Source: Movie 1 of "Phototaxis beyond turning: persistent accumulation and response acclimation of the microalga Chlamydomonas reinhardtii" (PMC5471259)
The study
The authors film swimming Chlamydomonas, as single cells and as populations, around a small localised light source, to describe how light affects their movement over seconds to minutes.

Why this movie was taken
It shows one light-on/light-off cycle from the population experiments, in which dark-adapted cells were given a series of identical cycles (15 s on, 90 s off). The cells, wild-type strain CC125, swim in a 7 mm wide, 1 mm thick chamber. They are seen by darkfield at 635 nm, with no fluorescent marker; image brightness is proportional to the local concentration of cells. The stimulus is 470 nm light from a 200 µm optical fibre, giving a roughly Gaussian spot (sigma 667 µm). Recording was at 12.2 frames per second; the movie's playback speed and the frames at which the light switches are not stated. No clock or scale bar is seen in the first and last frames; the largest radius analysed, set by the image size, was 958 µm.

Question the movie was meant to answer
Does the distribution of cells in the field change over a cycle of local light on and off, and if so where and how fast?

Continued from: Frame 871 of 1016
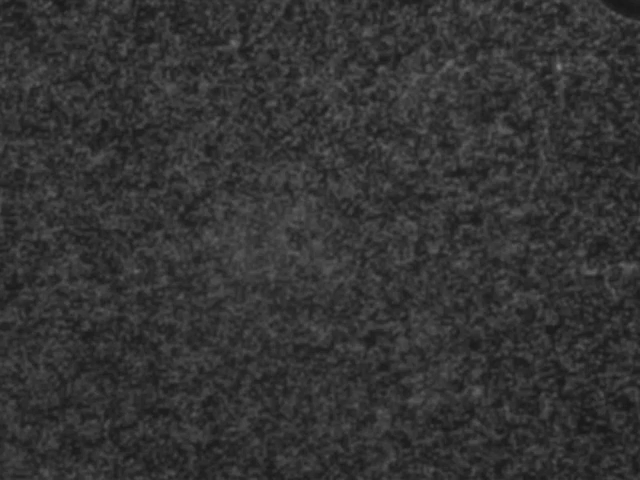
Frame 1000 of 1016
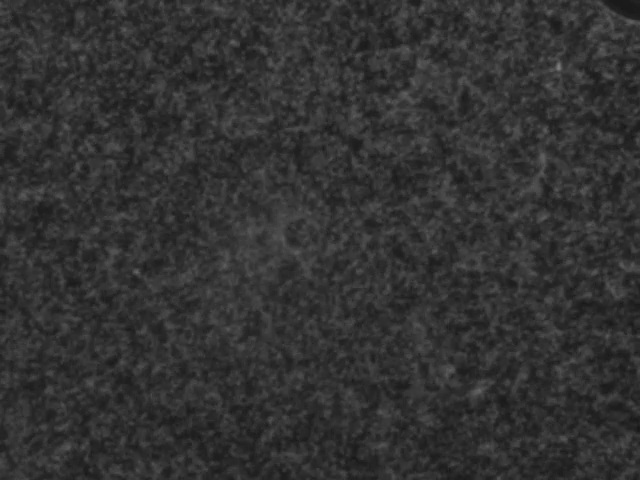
The population reaches a near-even spread as the last faint surplus drains away. The speckle keeps turning over around the same stuck specks and marks, and beneath that flicker scattering around the ring falls slightly in almost every direction, taking the surplus from about a sixth to near a twentieth of its peak. The shoulder toward the corner feature loses its remaining excess too.

The small ring with its dark interior is distinguishable again for much of the interval, roughly as at the start. It had blended into the crowd, so its return fits the cells around it having thinned to baseline and the blue light at the tip being off. The adjacent haze has returned to its starting brightness, which favours standing scatter over cells held there.

If the light went off near frame 281, about 59 s have passed at the recorded rate. Random swimming alone has therefore come close to resetting the population, leaving little gradient for the next pulse to start from.

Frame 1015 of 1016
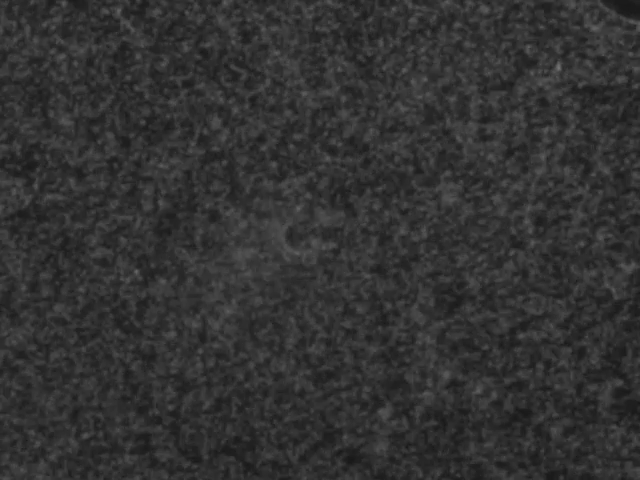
The population did not visibly redistribute over this last interval, about 1.2 s at the recorded rate. The cells are still swimming, since the speckle rearranges while the stuck speck near the corner stays put, but arrivals and departures balance across the field. The ring's outline comes and goes as cells cross it, and the haze beside it neither spreads nor sharpens, so no new gathering has begun.

Over the whole cycle, the cells built a broad crowd around the fibre during about 18 s of probable light, kept adding to it for about 8 s after the light went off, then lost it over the following 50 s. The speckle drifted inward during the light and outward afterwards, which shows directed travel toward the source and favours channelrhodopsin-driven steering over slowing as the cause. The switch times were inferred from the ring's brightness and the change in drift, and single paths were not followed, so slowing may still have added to the crowding.

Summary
Each Chlamydomonas cell swims with two flagella and rolls, so its eyespot makes directional light flicker on its channelrhodopsins. From other work, the resulting signals change the two flagella unequally and steer the cell (PMC7616094). Times assume playback at 12.2 frames per second. Dispersed swimmers filled the field evenly until about 5 s (frame 65), when the ring's interior brightened abruptly, probably as the blue light came on. From then the scattering speckle drifted toward the fibre from all sides, and about 2 s later density began to rise. The crowd grew steadily, with no sign of adaptation, until about 23 s (frame 281), when the ring dimmed and the inward drift began to collapse, probably at light-off.

The crowd did not shrink at once. Inward motion took about 8 s to die away, and the crowd peaked at 30 to 33 s (frames 370 to 400), with scattering about three quarters above its starting level. Net motion then turned outward. Slightly less than half of the peak surplus remained at 54 s (frame 655), a sixth at 71 s (frame 871) and about a twentieth at 82 s (frame 1000). Steering probably built the crowd, and random swimming erased it. The flanks emptied as the crowd grew and then nearly recovered, so their darkening was real depletion.

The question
Yes: cells redistribute reversibly. They accumulate around the probable light site while most outer flanks thin, then spread out again (frames 1, 220, 380, 655 and 1015). The crowd falls to half its height about 700 to 750 µm from its centre if the 958 µm scale is right. It responds within about 2 s of the probable light-on, grows for about 18 s of light, peaks some 7 to 10 s after light-off, loses half its surplus by about 21 s after the peak, and is nearly gone by the end.

The answer is clear for where and, within the uncertainty of playback, for how fast. The probable pulse lasts about 215 frames, 17.6 s at the recorded rate against the stated 15 s, so real times may be about 15% shorter. Collective inward drift that precedes any density rise points to steering rather than slowing, but single paths are unresolved and slowing could add to the crowd.

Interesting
1. The crowd keeps building after the probable light-off. Inward drift fades over about 8 s, close to the time a cell at 100 µm/s takes to swim from the crowd's edge to its middle. Persistent headings would explain this; a slowly fading response is the alternative. I am fairly sure of the delay, less of the cause; record a synchronised light signal and track single cells after switch-off.

2. During the light the surplus is weakest around the fibre and greatest in a belt 300 to 450 µm out; the middle fills in only after light-off, by about frame 400. The gradient vanishes at the spot's centre, cells may overshoot it, or the brightest light may repel some. I am fairly sure that the middle lagged, although the haze there makes the depth uncertain; vary spot width and intensity and track headings.

3. A haze beside the ring has the same brightness in the first and last frames. It is probably optical scatter, but cells could be held there: other work reports that Chlamydomonas flagellar adhesion responds to blue light (PMC7759384). Confidence is low; image an empty chamber, then focus on each wall through repeated cycles, including non-adhering mutants.

